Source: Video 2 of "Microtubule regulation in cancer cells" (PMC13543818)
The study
The author uses live-cell fluorescence imaging and computational tracking to measure microtubule dynamics in cancer and epithelial cell lines and in patient-derived cells, and relates them to oncogenes and drug treatment.

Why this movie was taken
It belongs to the experiments on dividing MDA-MB-231 cells, a human triple-negative breast cancer line that overexpresses MYC, imaged after MYC was knocked down with siRNA. The file has no caption. The text cites Videos 1 and 2 together, and also mentions adding a B-RAF or an EGFR inhibitor, so whether an inhibitor is present here is unsure. The single greyscale channel is most likely EB1ΔC-2xEGFP, which binds transiently to growing microtubule plus ends and appears as comet-like spots; the marker is not stated for this movie. There is one panel, with no printed clock or scale bar. The file has 120 frames; the methods give one image every 0.5 s for 1 min, but in a passage about organoids, so the timing here is unconfirmed.

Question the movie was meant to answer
Does MYC knockdown change the mitotic spindle and its microtubules in dividing MDA-MB-231 cells?

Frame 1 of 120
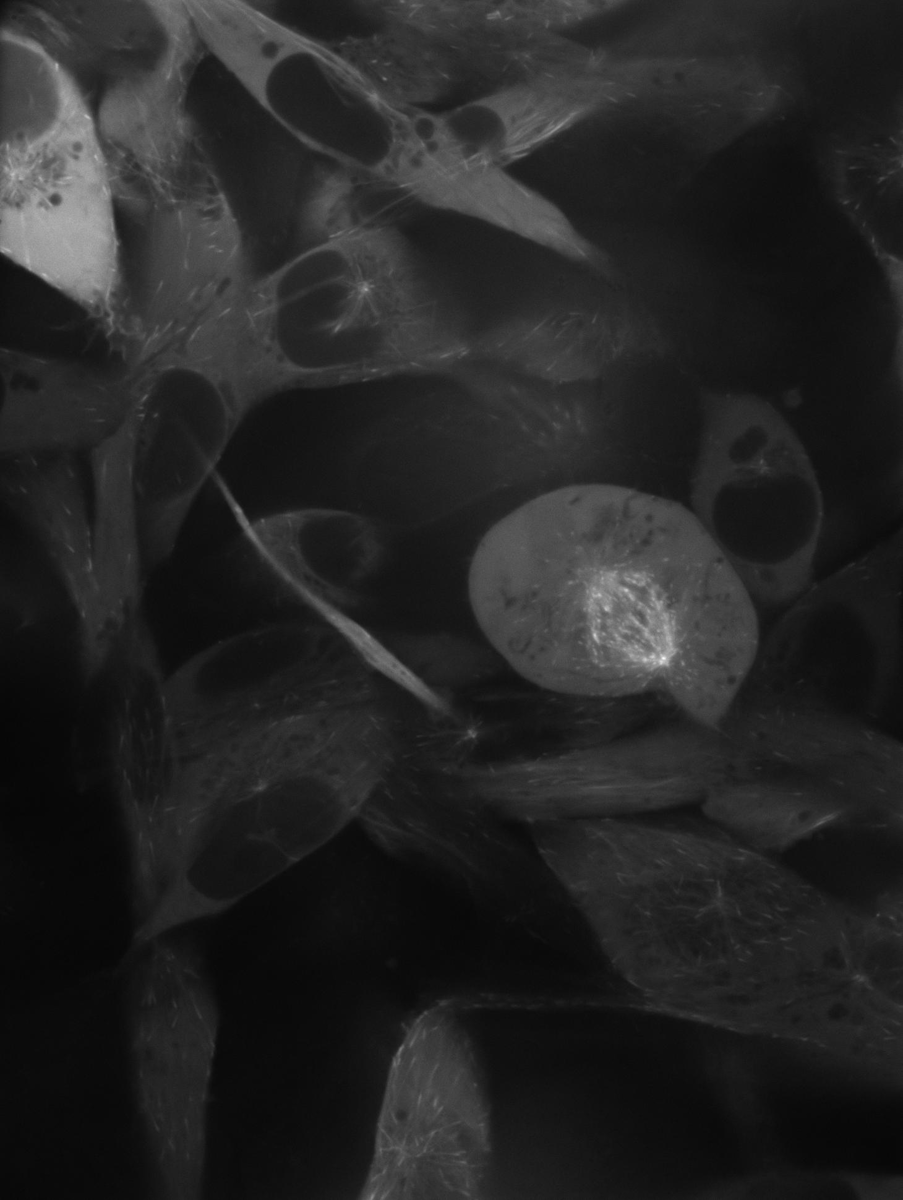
These are MDA-MB-231 breast cancer cells, one of them in mitosis among interphase neighbours, and the film probes how their microtubules grow after MYC knockdown. The marker, probably EB1ΔC-2xEGFP, binds the freshly added, GTP-like tubulin at growing plus ends and falls off as that lattice matures, so each comet marks a microtubule that is elongating; the diffuse glow is unbound protein.

In the interphase cells, centrosomes nucleate radial arrays whose comets spread toward the cell margins and line up along narrow processes. Their nuclei exclude the marker and stay dark. The rounded cell has no such dark nucleus, so its envelope has probably broken down, and it has concentrated microtubule growth into a compact spindle, with far sparser comets in the surrounding cytoplasm. In other mitotic cells, nucleation at the poles and along existing spindle microtubules produces this density.

One pole is sharply focused, close to the cortex beside a pointed extension the cell still keeps; the opposite side is broad, without a clear second focus. The spindle may be tilted out of the focal plane, still assembling, or poorly focused at that end. Chromosomes are unlabelled, so the stage is uncertain, probably prometaphase or metaphase. Without a control, this shape cannot be attributed to MYC loss.

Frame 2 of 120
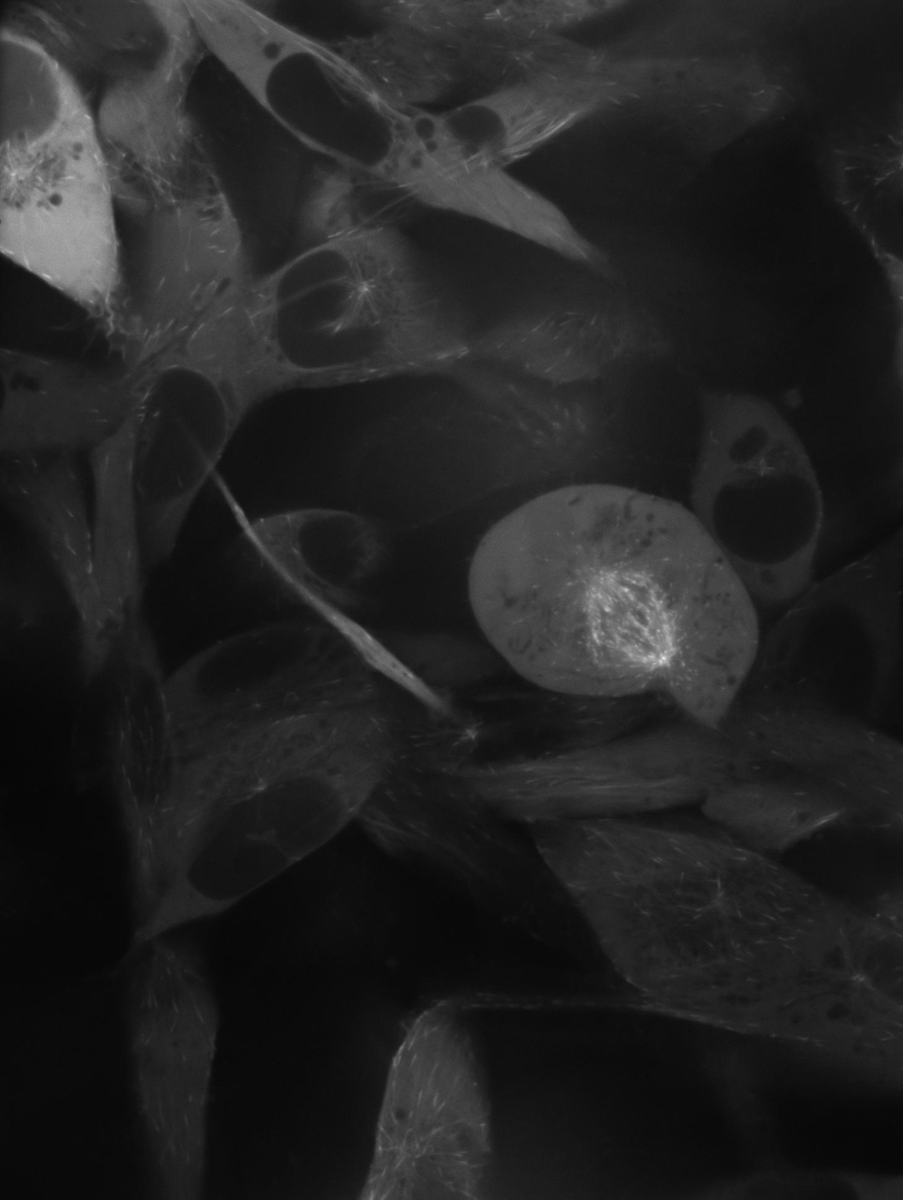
The microtubule arrays kept their organisation over this single interval. The spindle holds the same shape and position, with its one focused pole still beside the pointed extension, and comets in the flat interphase cells are in nearly the same places, shifted by about their own width or less. That fits plus ends adding tubulin: in other cells they grow at a few tenths of a micrometre per second, so if frames are 0.5 s apart, each tip should advance only about 0.1–0.2 µm. One step is too short to give reliable growth rates or show whether the spindle is changing.

One interphase cell's centrosome sits against its nucleus, and bundles from it cross the dark nuclear area in both frames. Since the envelope looks intact, these microtubules probably run over the nucleus or through folds in its surface rather than inside it.

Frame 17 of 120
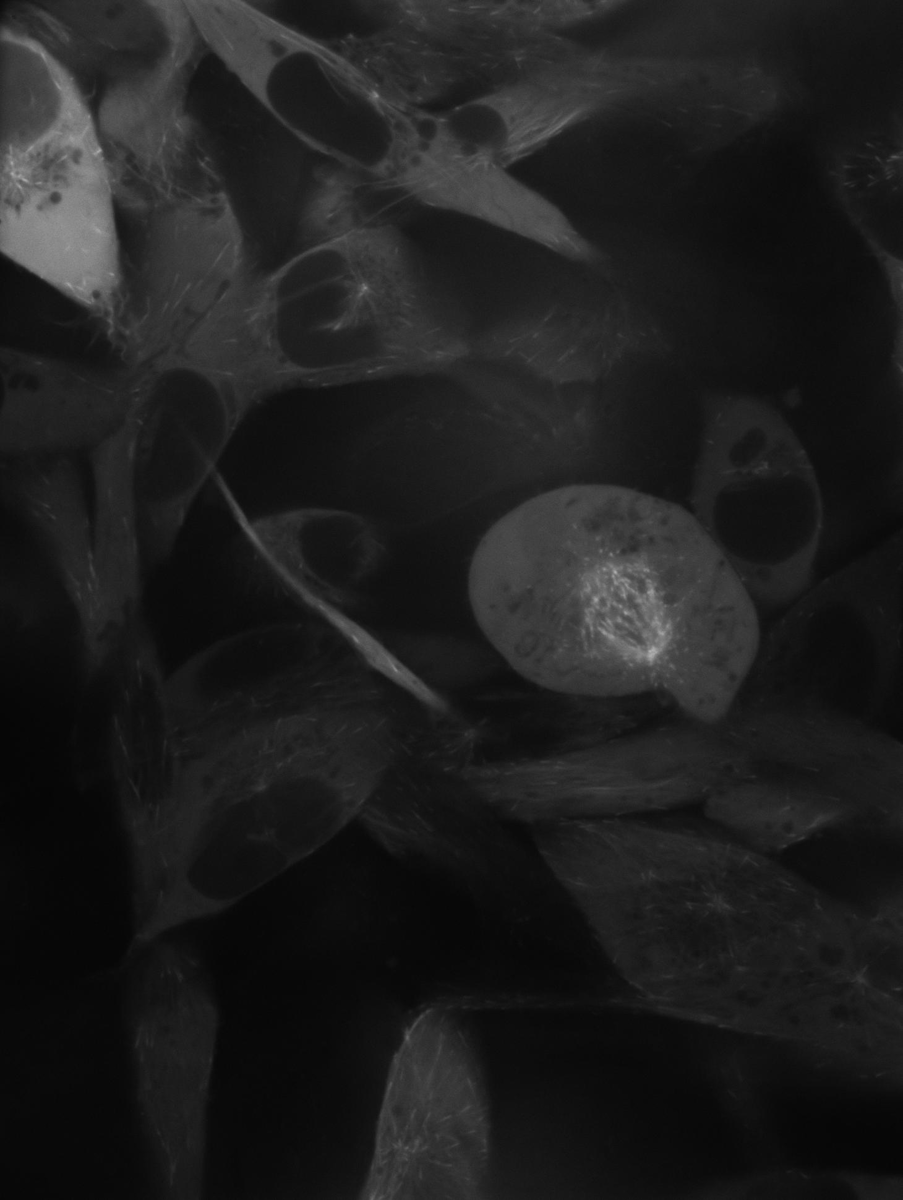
The spindle keeps its architecture while the growing tips that outline it turn over, and late in the interval the whole structure starts to leave the extension. The comet pattern in the spindle body is redrawn, yet the focused pole persists and the far side stays broad. If frames are 0.5 s apart, about 7.5 s have passed, enough for many plus ends to advance 1–3 µm or stop growing and lose the marker, so new growth must be replacing them. For roughly the first ten frames the spindle is still; it then travels away from the extension by about 7% of its own length and turns by about 9°, without changing length. Astral microtubules engaged by cortical dynein could begin such a movement. No anaphase separation appears.

The fine tip of the mitotic cell's extension becomes blunter, although the extension as a whole hardly shortens. Cortical tension may be rounding off a remaining interphase process; in other cells, RhoA-driven actomyosin contraction and adhesion loss do this. Interphase comets also rearrange within arrays that keep their centres. The slight dimming across cells is more likely bleaching than reduced microtubule growth.

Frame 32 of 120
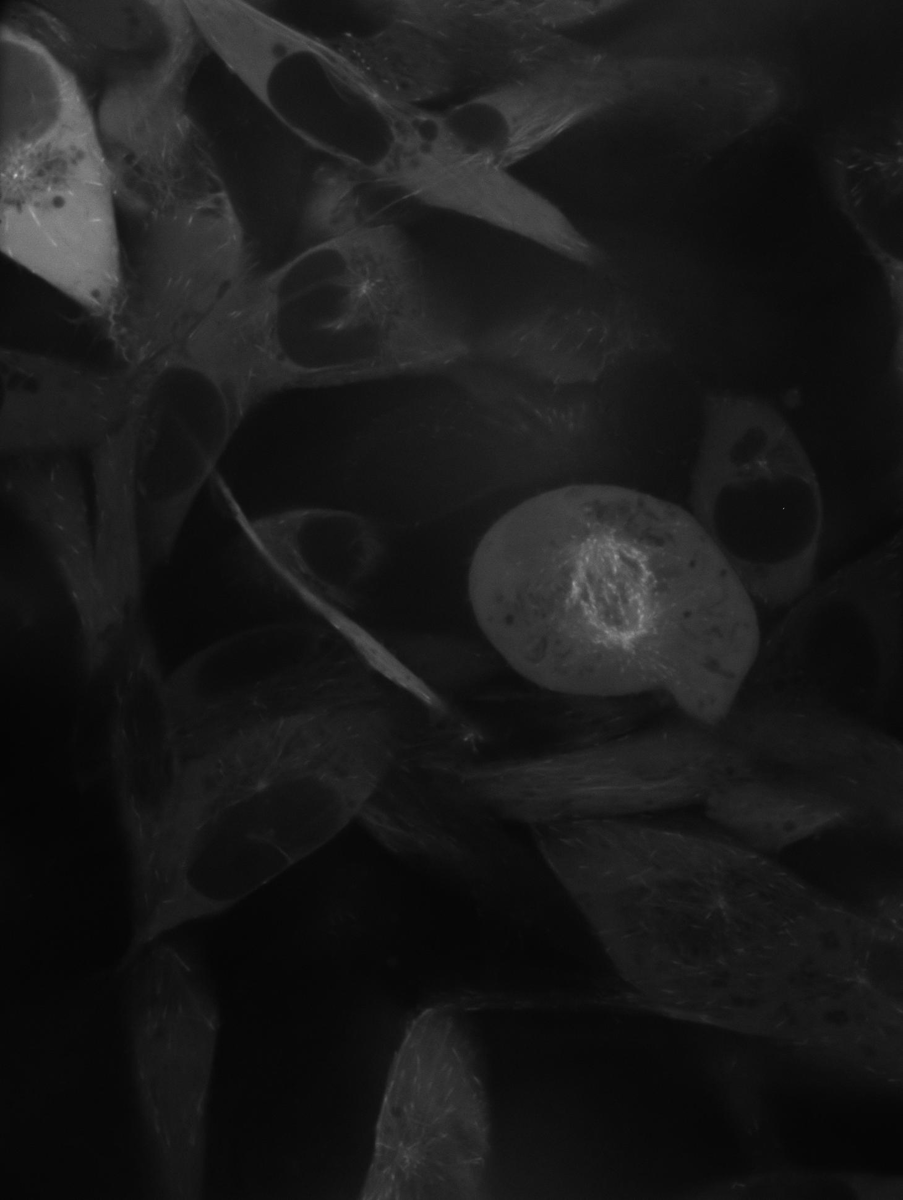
The spindle now travels bodily through the cytoplasm, away from the extension and toward the middle of the cell. Both ends move in the same direction by similar amounts, the body shifts by about a fifth of its length and turns by about 13°, and its length stays the same, while the cell outline hardly changes. Dark vesicles ahead of the spindle are carried forward, and those along its flanks circulate back, so the cytoplasm is flowing around a moving object; tilt or focal drift alone would not produce this.

The movement peaks about midway and stops near the end of the interval. At its peak the spindle covers about as much distance per frame as growing comets do in neighbouring interphase cells. In other human cells, dynein and NuMA clustered at the cortex pull the spindle in this way (PMC6037482). Here the motor is not seen, and pushing by microtubules growing against the cortex beside the extension is also possible.

As the spindle arrives, its growing ends outline a more even oval: the end facing the extension loses its single sharp focus and broadens, the far end becomes better defined, and comets line both flanks around a sparser middle. A small focal change may add to this. The sparse middle may be where unlabelled chromosomes sit, but there is no sign of anaphase. The extension has not clearly shortened.

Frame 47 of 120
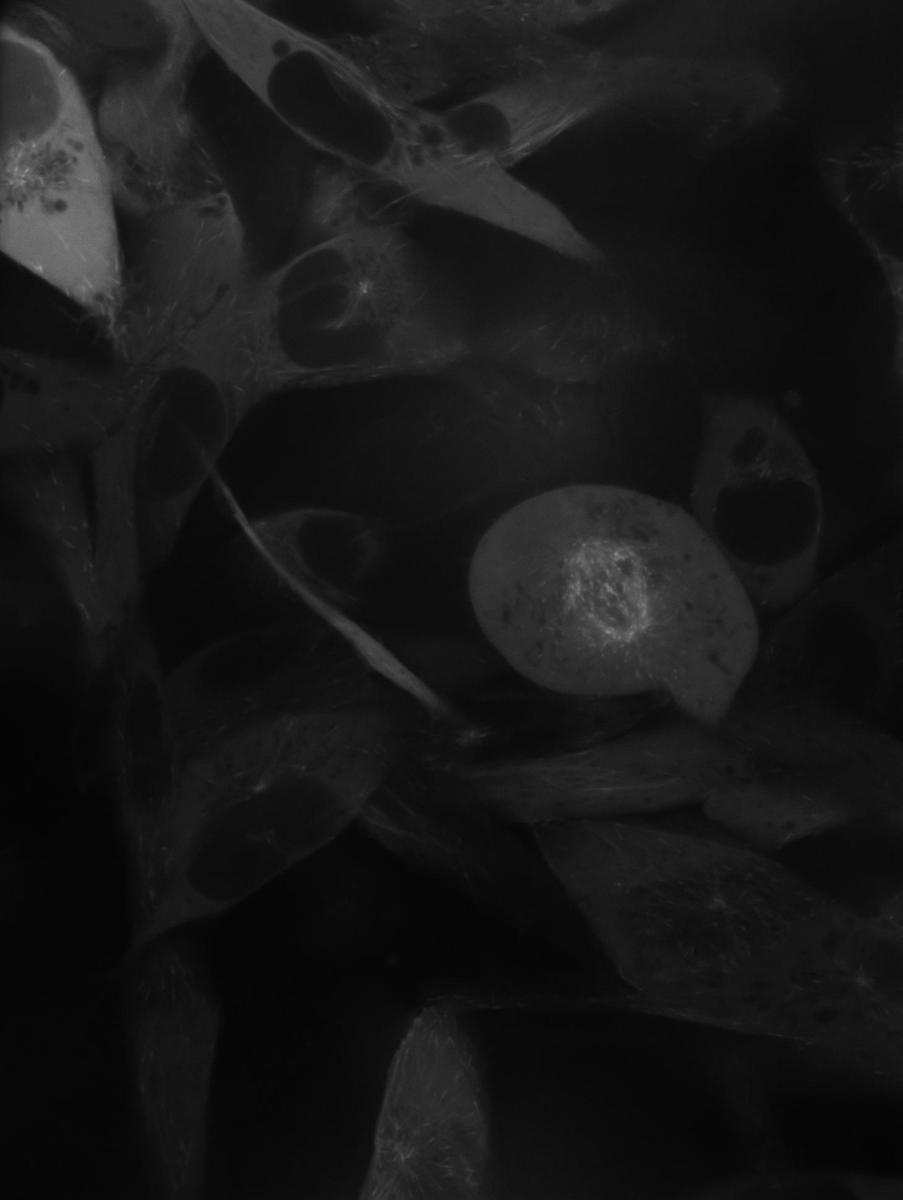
The spindle has stopped travelling and rests near the middle of the cell, still compact and pre-anaphase while its plus ends keep turning over. It moves by less than 3% of its length and turns only a few degrees, so whatever forces drove the earlier travel now roughly balance. The open oval fills in gradually: comets form an irregular mesh across its middle, enclosing small dark gaps, and the end away from the extension becomes slightly flatter. Short comets fan from the end facing the extension into the cytoplasm, so microtubules are still growing outward there, as astral microtubules do at a pole.

The mesh could mean that microtubules are reorganising around chromosomes, which probably occupy some of the gaps. A slightly shifted viewing depth could look similar, since an interphase centrosome beside its nucleus sharpens over the same interval.

The mitotic cell's outline and extension hold steady, so no further rounding is evident. Interphase arrays keep their centres while their comets rearrange.

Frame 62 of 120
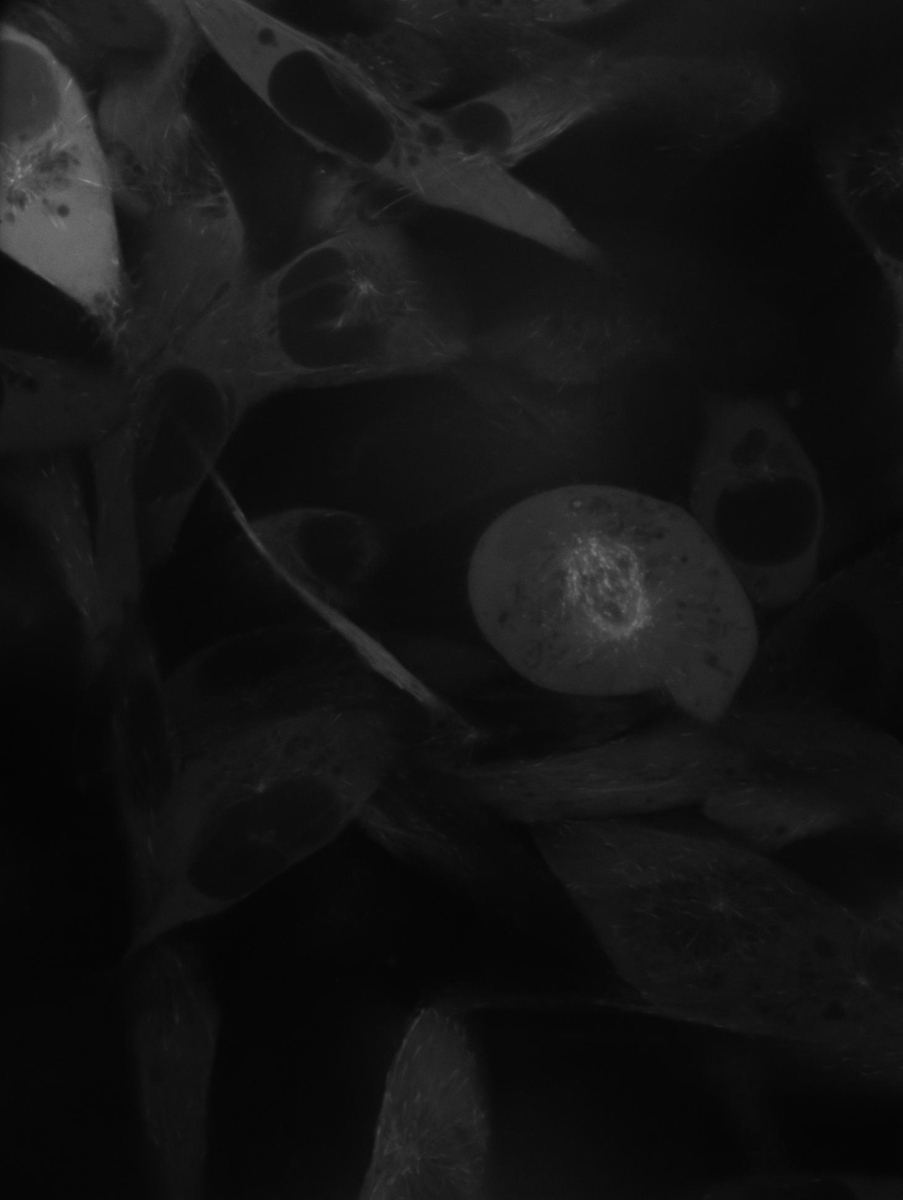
The spindle keeps its size and pre-anaphase organisation while growing ends keep replacing one another, and it creeps only slightly farther from the extension, by about 3% of its length. Comets still enclose small dark gaps, but their mesh is redrawn, and short comets continue to radiate from the end facing the extension. Neither end gains or loses growth relative to the rest. This fits the balanced state already described, perhaps while chromosomes, which are unlabelled, complete attachment or alignment.

The clearest change is in interphase. Over the strongly expressing cell, a thin, straight track appears beside the centrosome early to midway through the interval and persists. Because it runs on past the cell's edge over the neighbouring cell, it is more likely a thin process or fibre from an overlapping cell than a microtubule bundle belonging to this array, although bright streaks on it could still be plus ends growing inside it. In its neighbour, both strands crossing the nuclear area keep their prominence while comets around the centrosome change, so the strands outlast individual growing ends.

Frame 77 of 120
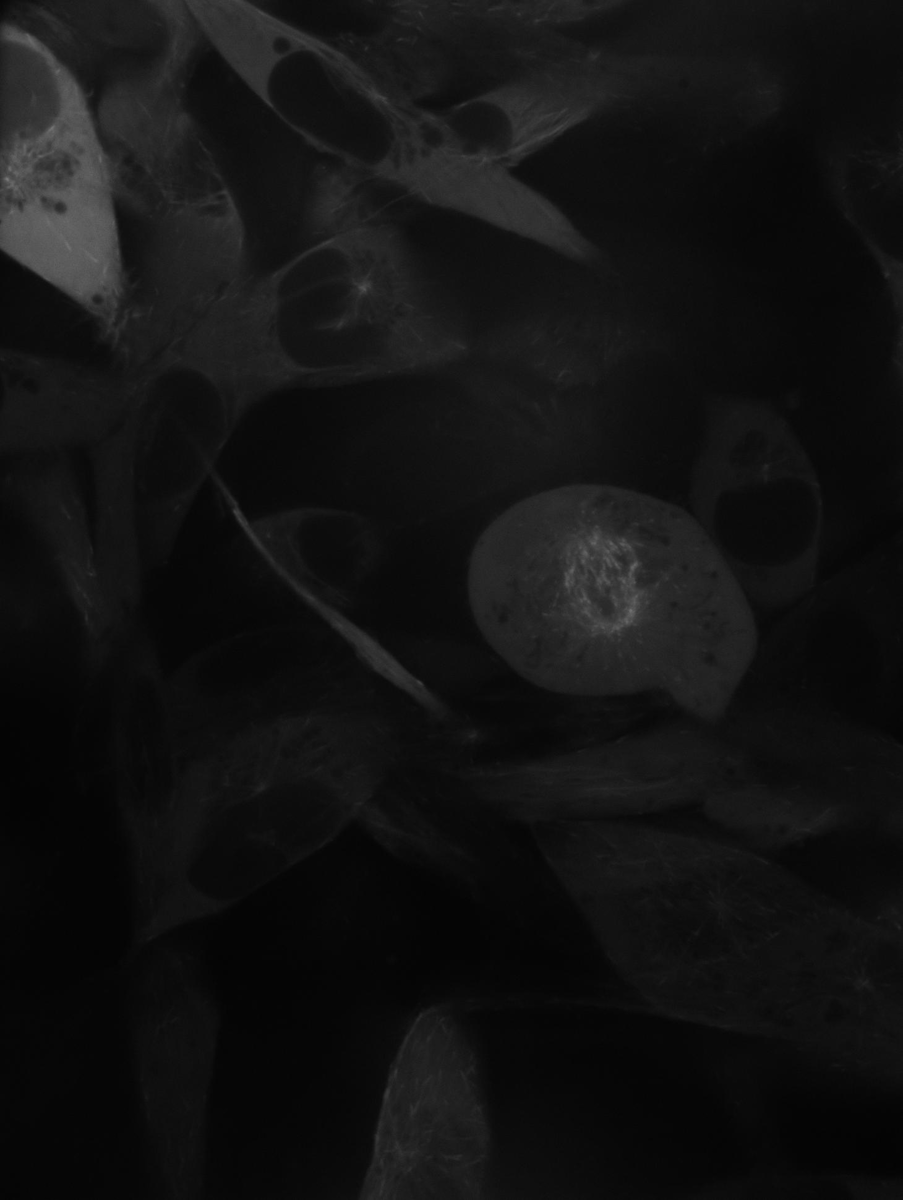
The spindle stays pre-anaphase, with its growing ends still turning over, but it is not quite at rest: it drifts farther from the extension by about 5% of its length and turns by about 9°, at constant length. Short streaks of marker redraw the mesh around the dark gaps inside the oval, so microtubules may be growing between unlabelled chromosomes there, though a small focus shift could also do this. Short comets still fan from the end facing the extension. Sister-chromatid separation or spindle elongation cannot be inferred. The extension begins to shorten very slightly.

In interphase, the straight track over the strongly expressing cell is no longer distinct, so it was either short-lived or only briefly in focus. Radial centres in two flat cells also fade while others stay clear, which suggests focus rather than lost nucleation.

In an elongated cell, a round, marker-excluding body, probably a vacuole or large endosome, has just stepped away from the nucleus and now moves back toward it, coming to rest before the interval ends. Dynein on microtubules could pull it, but cytoplasmic flow is possible too.

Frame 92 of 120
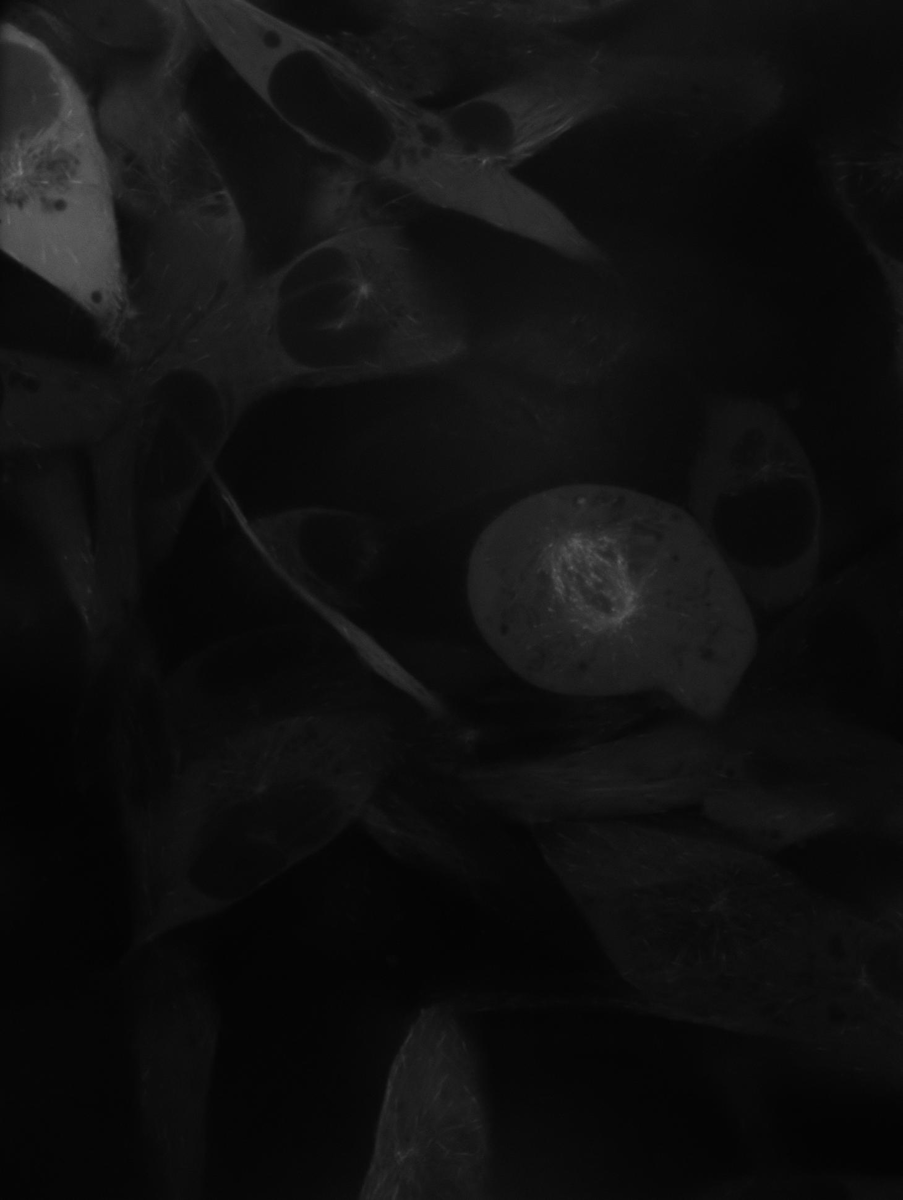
The spindle is still pre-anaphase but swings, so that its long axis turns by about 19°. The end away from the extension sweeps sideways by more than a fifth of the spindle's length while the dense end shifts less than half as far, so the oval comes to slant toward the extension. The swing starts early in the interval, and the spindle's length barely changes. Vesicles in the mitotic cytoplasm circulate in the same sense, so the spindle is really turning in the plane rather than only being viewed at another depth. Astral microtubules pulled by cortical dynein are a likely cause, though no motor is seen. Inside the oval, the mesh gives way to longer streaks around an elongated gap. Comets still fan from the dense end, and two separating halves do not appear. The main outline holds, while the extension is slightly shorter.

A radial centre that was faint in a large flat interphase cell is distinct again while another nearby has faded, which supports focus changes rather than lost nucleation.

The round body in the elongated cell stays near the nucleus, then steps away late in the interval. That weakens the case for sustained dynein transport and leaves two-way motor movement or cytoplasmic flow possible.

